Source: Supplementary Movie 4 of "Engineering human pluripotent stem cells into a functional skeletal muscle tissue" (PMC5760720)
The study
The authors derive muscle progenitors from human pluripotent stem cells by switching on Pax7, embed them in a fibrin-based gel to make cylindrical 3D muscle bundles, and test the bundles in culture and after implantation in immunodeficient mice.

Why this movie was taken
It belongs to the implantation tests. Bundles differentiated for 2 weeks were placed in a dorsal skinfold window chamber on NSG or nude mice. The human muscle cells carry the calcium sensor GCaMP6 under the MHCK7 promoter (shown in grey, brighter when calcium rises). The movie is in sections. The opening card announces intravital imaging at day 7 post-implantation, without stimulation, in an anaesthetised mouse. Other sections should show excised skin with its implant under electrical stimulation; the paper uses 1 Hz and 20 Hz, but their order here is unsure. Arrows were added by the authors to mark cells of interest. Cameras recorded at 20 ms resolution; playback speed is not stated. No clock or scale bar is visible in the two frames checked.

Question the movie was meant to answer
What does calcium do in the implanted bundles, with and without electrical stimulation, and where?

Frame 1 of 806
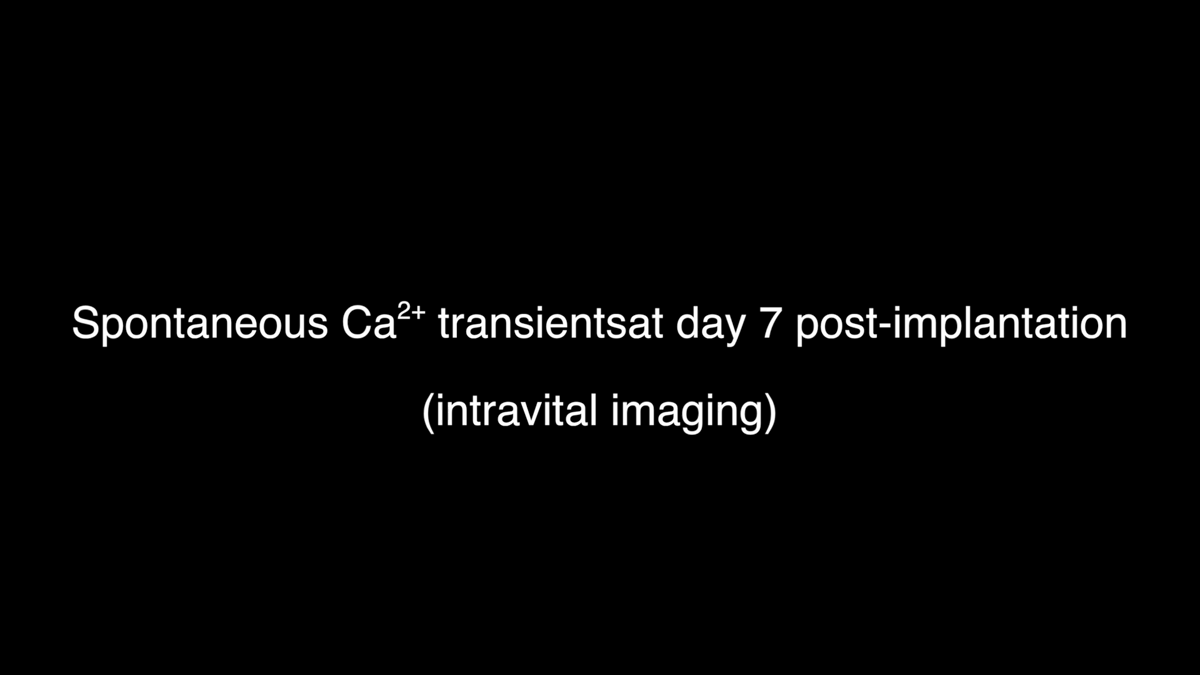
The system is a bundle of human skeletal myotubes, derived from Pax7-induced progenitors and matured for 2 weeks in fibrin gel, now living beneath a window in the back skin of an immunodeficient mouse. MHCK7 is a muscle promoter, so GCaMP6 reports calcium from the human muscle cells and leaves the host tissue silent.

In mature muscle, a motor nerve triggers an action potential that runs along the membrane and into the T-tubules. There the voltage sensor Cav1.1 opens RyR1, the sarcoplasmic reticulum releases calcium, the sarcomeres contract, and SERCA pumps the calcium back. In other work, immature or non-innervated myotubes also fire on their own, through unstable membrane potential or spontaneous store release. A graft one week old probably has little or no functional nerve supply, so unprompted activity would most likely arise within the fibres themselves, though this recording alone could not exclude host input.

The experiment asks whether the grafted fibres survive and still cycle calcium, first unprompted in the anaesthetised mouse, then under electrical pacing. No cells are visible yet: the opening card only announces spontaneous transients at day 7, imaged intravitally, so the fibres' resting calcium and activity remain to be seen.

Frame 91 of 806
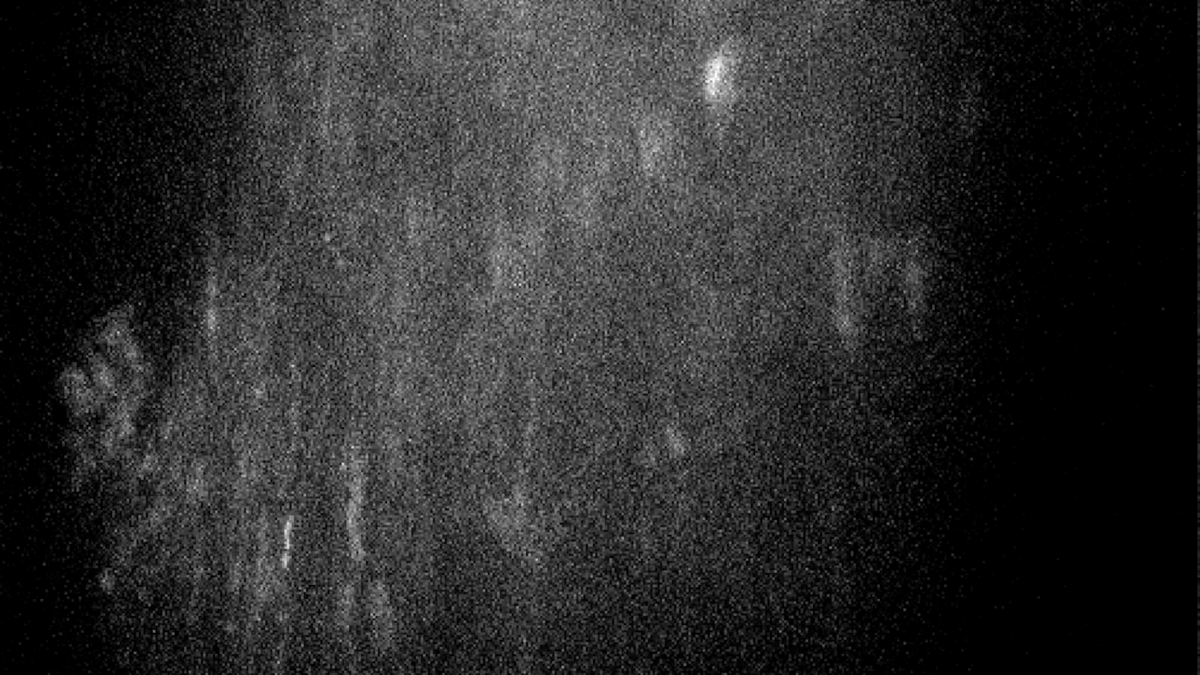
The grafted human muscle is still present a week after implantation: GCaMP6 outlines slender, mostly parallel myotubes running along the bundle, so cells expressing this muscle-driven sensor have persisted and kept at least part of the alignment they gained in the gel. Low resting calcium gives most of them a faint glow, further blurred by scatter from fibres at other depths.

Calcium signal is uneven between fibres. A few short segments and one compact spot stand well above their neighbours, while the rest stay dim, so the bundle is not firing as a unit at this instant. That would fit myotubes that are electrically separate, each with its own membrane and stores, rather than coupled like heart cells. This single view cannot show whether the bright segments are in mid-transient, hold chronically high calcium because they are injured, or simply carry more sensor or lie nearer the window. A rise followed by decay in the same fibre would identify a transient.

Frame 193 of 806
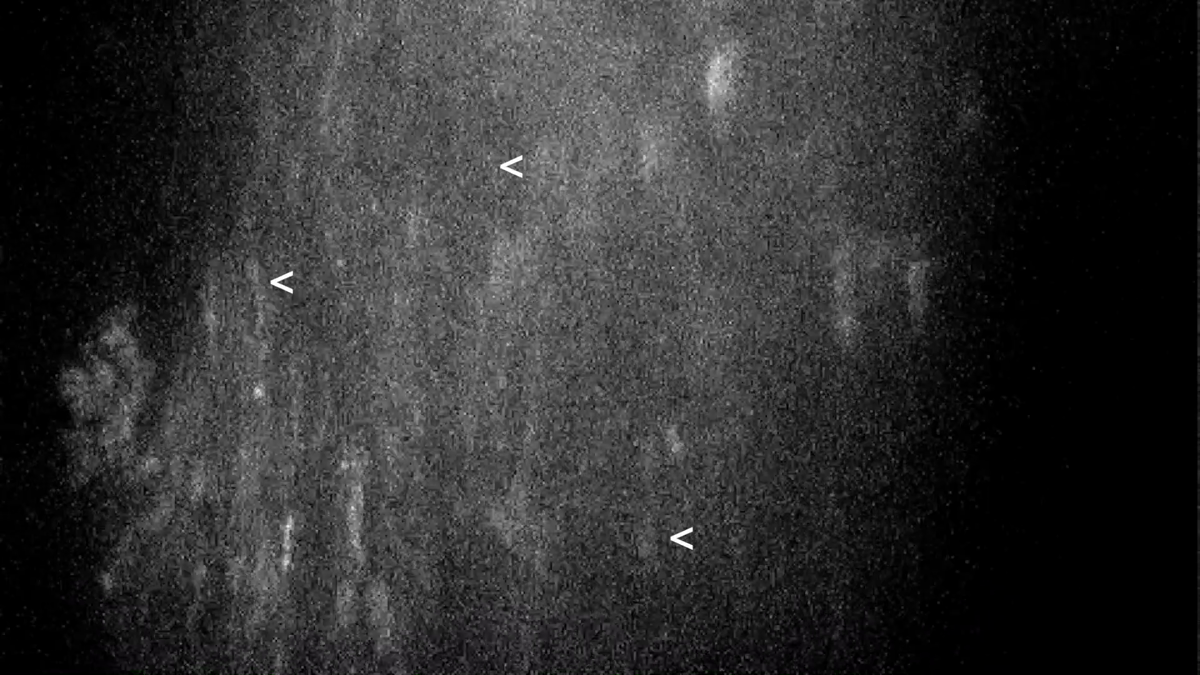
Individual grafted myotubes are now releasing and clearing calcium on their own, each at a different time. A deep, blurred fibre beside the upper arrow brightens by about a third along much of its visible length, then fades back toward its neighbours. A fainter one by the lower arrow rises next, roughly twenty movie frames later, and holds its signal. While it is still raised, a thin fibre at the bundle's left edge lights up and then partly decays. These are the rise-and-fall transients the last note asked for, so these fibres still have working stores and pumps.

The staggered timing supports electrically separate fibres and argues against a breathing or focus artefact, which should affect neighbours together. The three fibres are not immediate neighbours, so this does not look like one wave crossing the bundle. Signal along a length of fibre probably reflects a spontaneous action potential triggering RyR1 release, though a store-driven wave is possible. SERCA probably drives the slower fall, with GCaMP6's own kinetics prolonging it.

Most segments bright earlier stay bright, favouring sustained calcium, more sensor or shallow position over transients; the compact spot dims by only about a tenth.

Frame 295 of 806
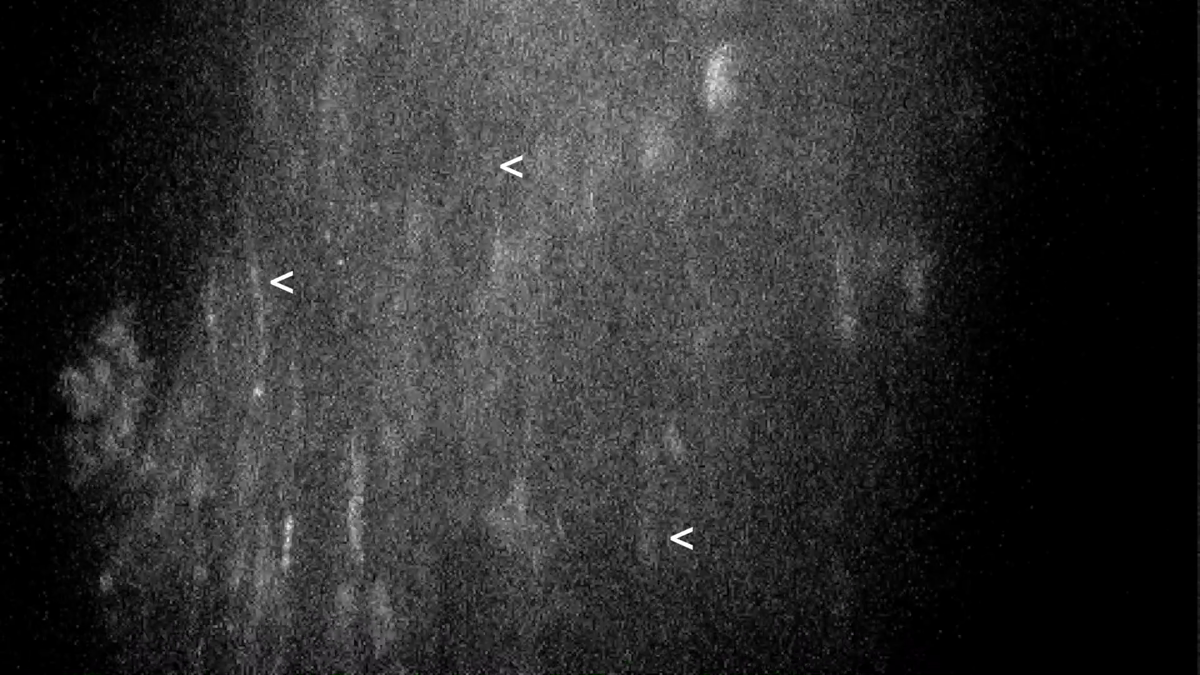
The grafted myotubes add no new transient here, and repeated firing cannot be inferred. In the last stretch of the recording, up to about frame 211, the thin left-edge fibre settles close to its resting glow. The lower fibre stays nearly a tenth above its level before firing, which suggests slow or incomplete clearance, though a small focus change could contribute.

The movie then jumps back and replays the same day 7 clip, identical down to the camera noise. The sudden dimming of the lower fibre and the altered spots near the left fibre mark this join, not calcium clearance or tissue movement. The upper, lower and left fibres therefore brighten again in the same order because the same events are being shown a second time.

Each marked fibre is known to have fired once. Whether its membrane and stores reset and reach threshold again remains open, and so does whether the lower fibre reliably leads the left one. The persistently bright segments still show no clear transients, consistent with sustained calcium, high sensor content or shallow position.

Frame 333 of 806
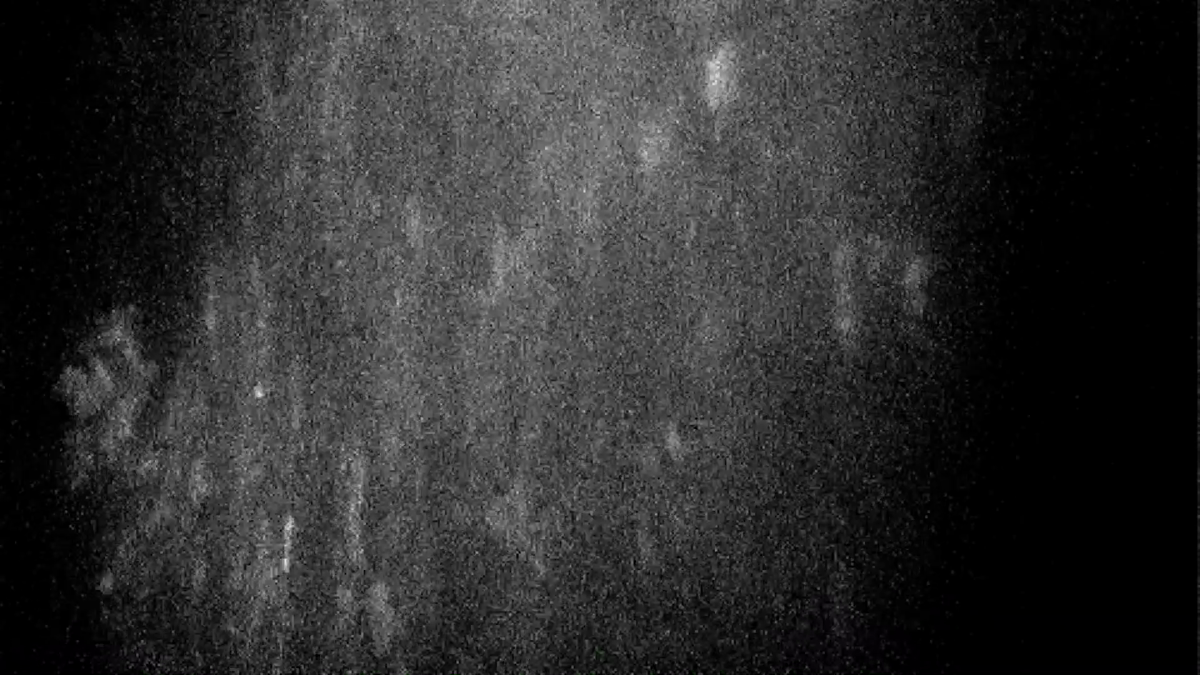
The grafted myotubes show no new activity: these frames are the tail of the replayed day 7 clip, already seen before frame 212. The thin left-edge fibre again finishes clearing its one recorded transient, having lost half its rise about twenty movie frames after its peak and then sinking toward a faint line. SERCA pumping probably dominates this recovery, although the sensor's own decay also shapes it.

No other fibre fires during this tail. The lower fibre keeps fading slowly and the deep upper fibre is back at rest. The recording therefore contains a quiet stretch after three staggered transients, but it is too short to give a firing rate or to show that the fibres fire repeatedly with pauses.

The bright segments and compact spot hold nearly steady. The point along the left fibre also stays bright as that fibre dims, and it began brightening before that fibre fired. It therefore probably marks concentrated sensor, autofluorescence or a separate damaged cell drifting into focus, rather than the fibre's shared cytosolic calcium.

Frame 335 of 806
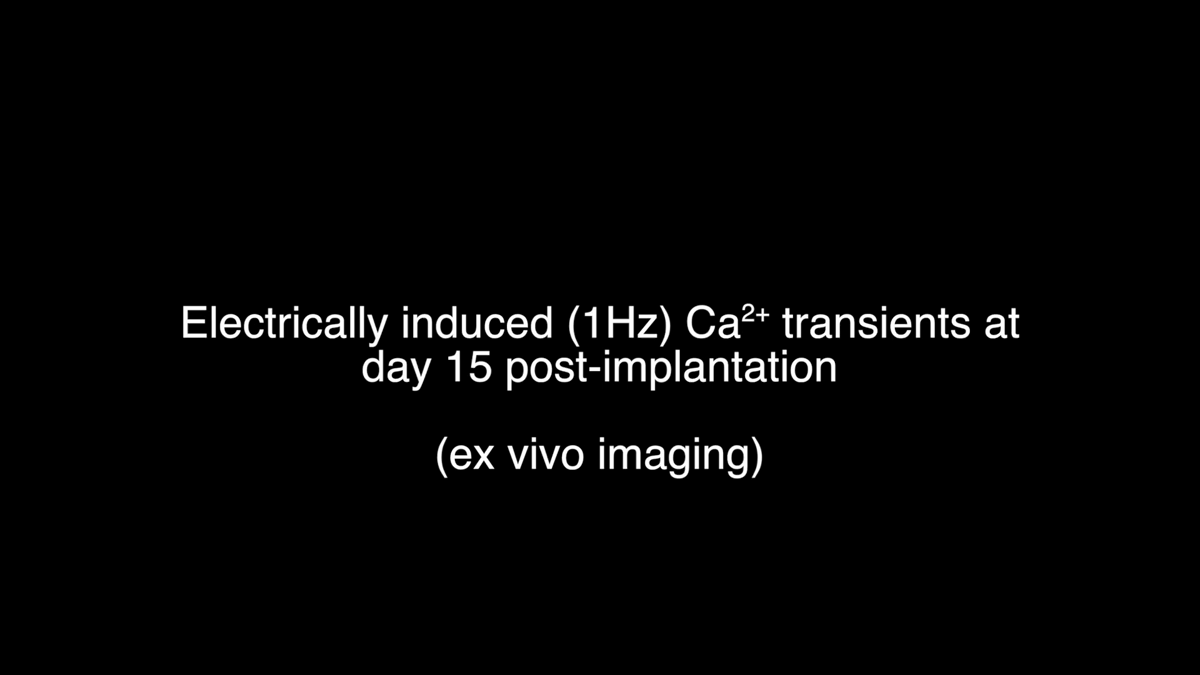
The question now shifts from whether grafted myotubes fire unprompted to whether they obey an imposed electrical command. The card announces 1 Hz pacing at day 15, ex vivo, so the graft has had eight more days in the host than the day 7 graft and is now cut off from blood flow and central nerve input. No cells are visible yet.

Each pulse should depolarise the fibre membranes directly, so a nerve supply is not needed. If Cav1.1 and RyR1 are working, fibres should release calcium together, once per pulse. SERCA probably has time to clear most of it within a second, giving separate twitch-like transients rather than a sustained rise. Such synchrony would reflect the shared stimulus and would not contradict the electrical separation inferred at day 7. Fibres that stay bright or dark through the pulses may be damaged, inexcitable or out of focus. Because age and preparation also change, any difference from day 7 cannot be credited to pacing alone.

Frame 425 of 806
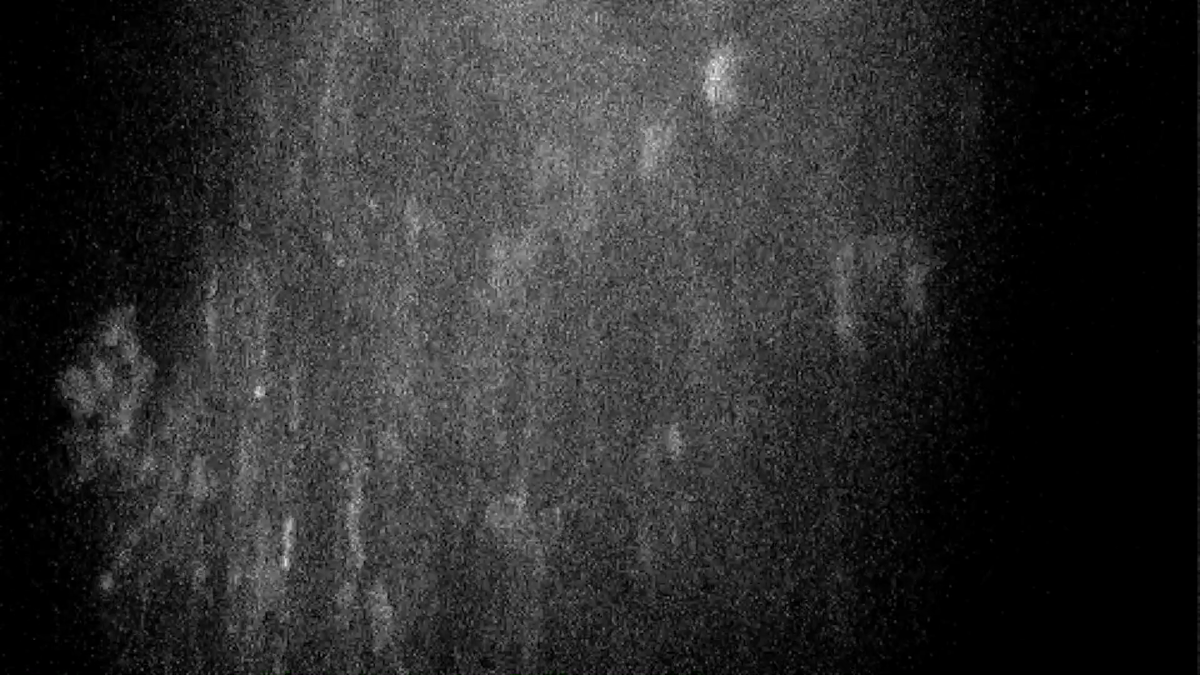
The paced day 15 muscle is still not in view: this single image shows the day 7 graft again. The same bright segments, compact spot, rounded clump and bright point along the left-edge fibre sit in the same places as in the intravital section. It is most likely a frame from the end of that clip left in by editing, so it says nothing about whether fibres follow 1 Hz pulses or how the graft fares at two weeks.

As a last look at day 7, it fits the quiet end of that recording. The left-edge and upper fibres are near rest and the lower fibre is still slightly raised, while the diffuse glow comes from many low-calcium fibres at different depths, spread by scatter.

The clump of rounded profiles at the bundle's edge keeps its shape throughout the day 7 views and does not look like myotubes; it could be damaged, rounded graft cells or autofluorescent host tissue. The pacing test still requires seeing many fibres brighten together, once per pulse.

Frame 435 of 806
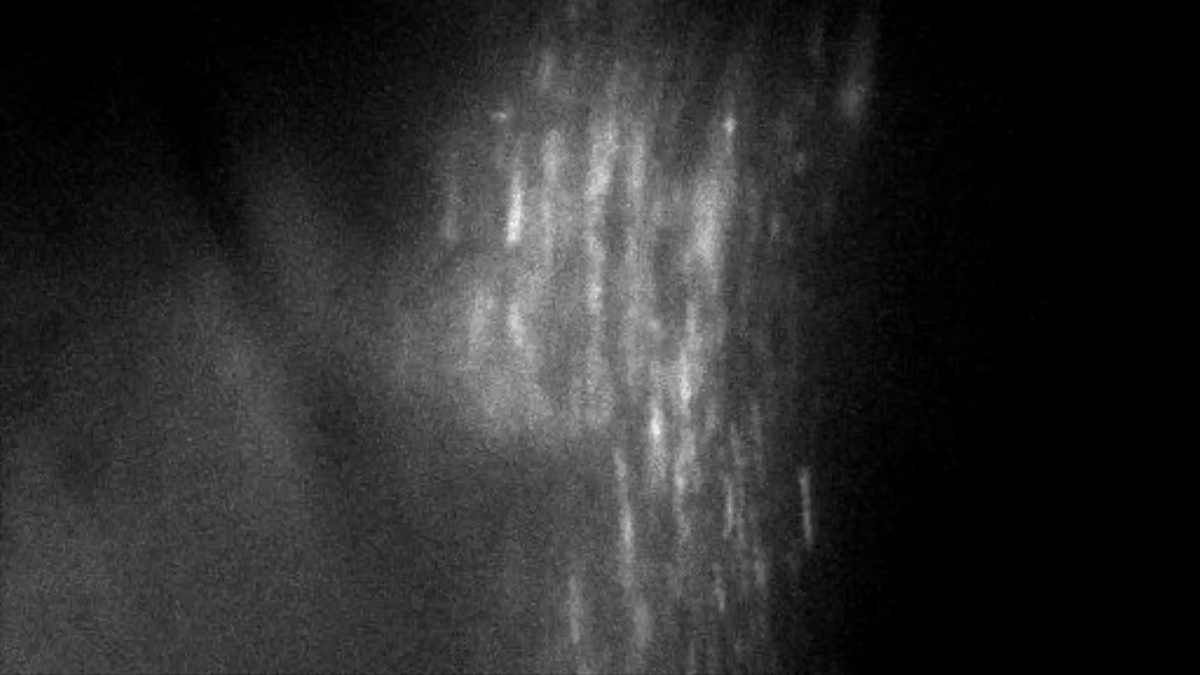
Grafted myotubes at day 15 release calcium together at what is most likely the first paced pulse. A new field opens after the 1 Hz card: densely packed, aligned GCaMP6-expressing fibres beside dim, blurred tissue that is probably host or deeper graft. The fibres rest, sharply outlined, for the first few frames; then the bundle jolts sideways as one and moves most of the way back within two movie frames.

Light summed over the whole bundle rises by about 14%, whereas the neighbouring tissue changes by only about 3%. Sideways movement or blur would mostly redistribute light, so most of this gain is raised calcium, probably from RyR1 opening in many fibres at once. The response is very uneven. A broad fibre beside the brightest short segment gains about a quarter and becomes conspicuous, while most others gain roughly 5 to 15%, some of it light scattered from responding neighbours. The short segment gains only about 5%, suggesting sustained calcium or high sensor content.

The jolt is mainly across the fibres rather than along them, so host skin muscle excited by the same pulse may supply some of it.

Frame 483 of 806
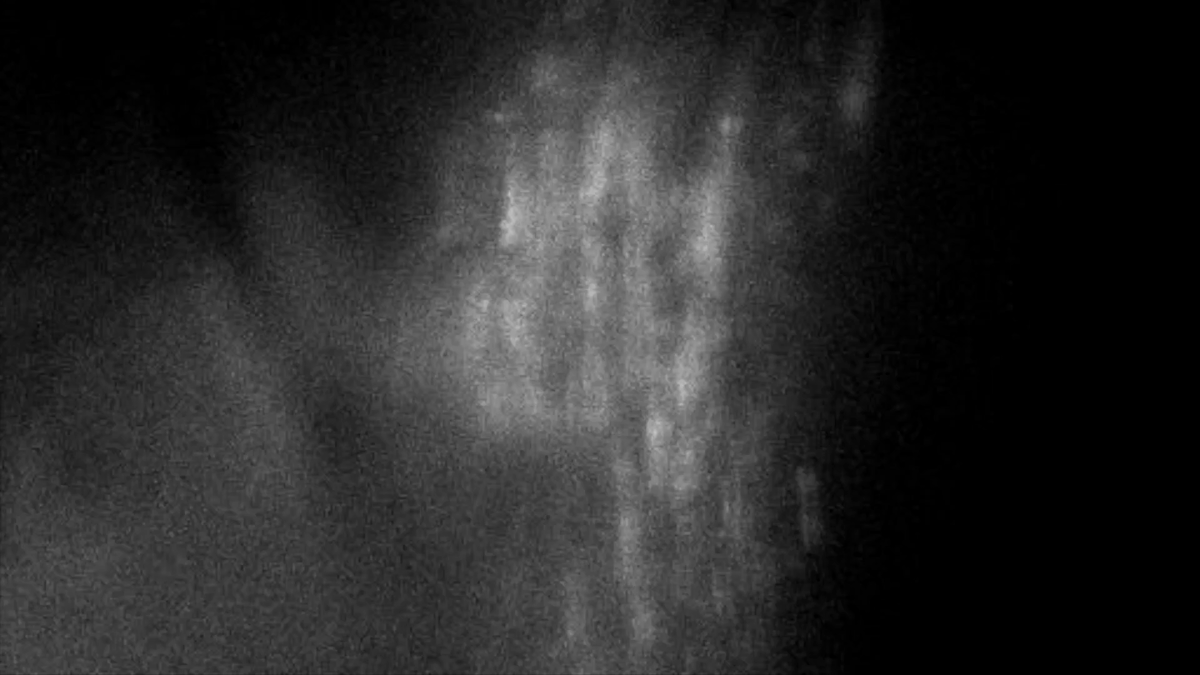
The grafted myotubes clear the calcium they released together, then the bundle jolts a second time. The broad fibre beside the brightest short segment fades while its outline stays sharp, losing half its gain in about fifteen movie frames and returning within a few percent of rest. The fainter shared glow of its neighbours falls too, whereas the short segment barely changes, arguing against bleaching. SERCA uptake probably drives this fall, with GCaMP6's slow decay stretching it, and it is almost complete before the next pulse.

The second jolt comes fifty movie frames after the first. If pacing is at 1 Hz as announced, that spacing is one second and the fibre's decay constant is about a third of a second.

At the end the lone segment at the bundle's edge appears in two positions side by side. The tissue therefore moved within one exposure, and the filling of gaps between fibres is mainly smear. Light summed over the bundle has risen by only about 4%, so a new RyR1 release is probably just beginning.

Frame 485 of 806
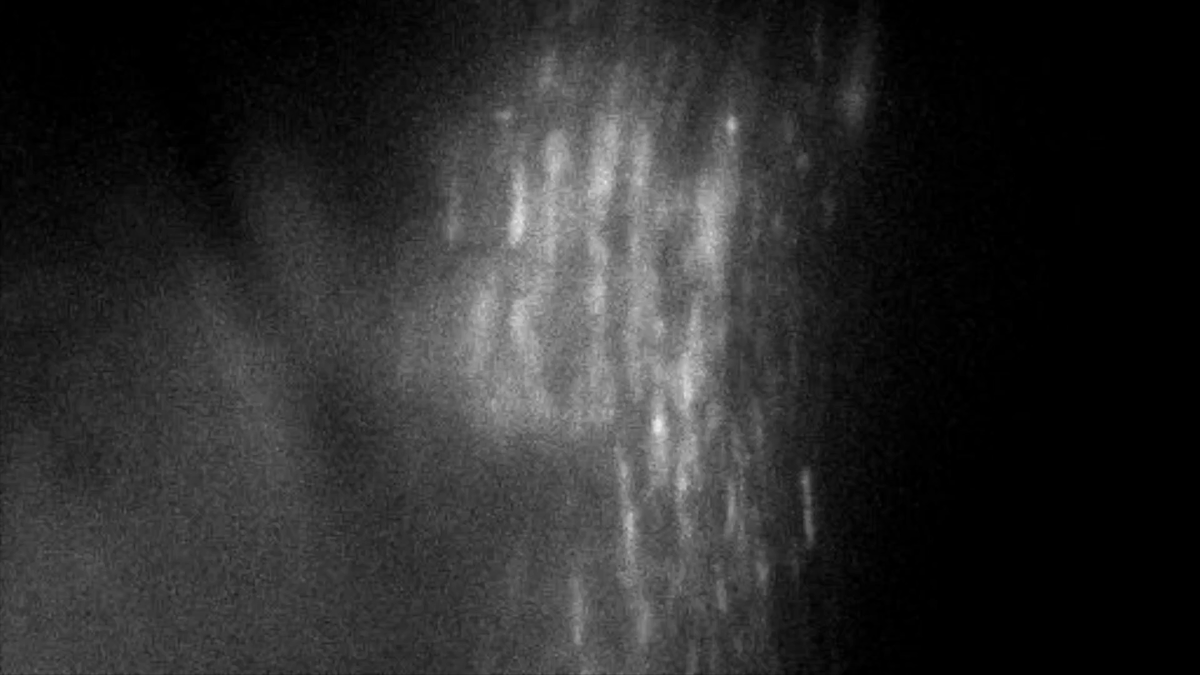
The grafted myotubes release calcium together a second time. As the fibres regain their outlines within two movie frames, light summed over the bundle climbs from about 4% to 15% above rest, which sharpening alone cannot produce. The broad fibre beside the brightest short segment again gains most, about a quarter, and the glow in the gaps between fibres rises although the outlines are sharper. The short segment returns to little more than its resting brightness, so it again barely follows.

RyR1 release is therefore nearly as abrupt as the movement, as expected when one pulse depolarises many fibre membranes at once. The unequal gains suggest fibres differ in excitability, store content or sensor level, although scatter from strong responders probably adds to the weaker signals.

The bundle has not fully settled: its centre is still displaced sideways a little more than the lone edge segment. Such uneven shift fits contraction in or beside the graft, and host muscle may contribute.

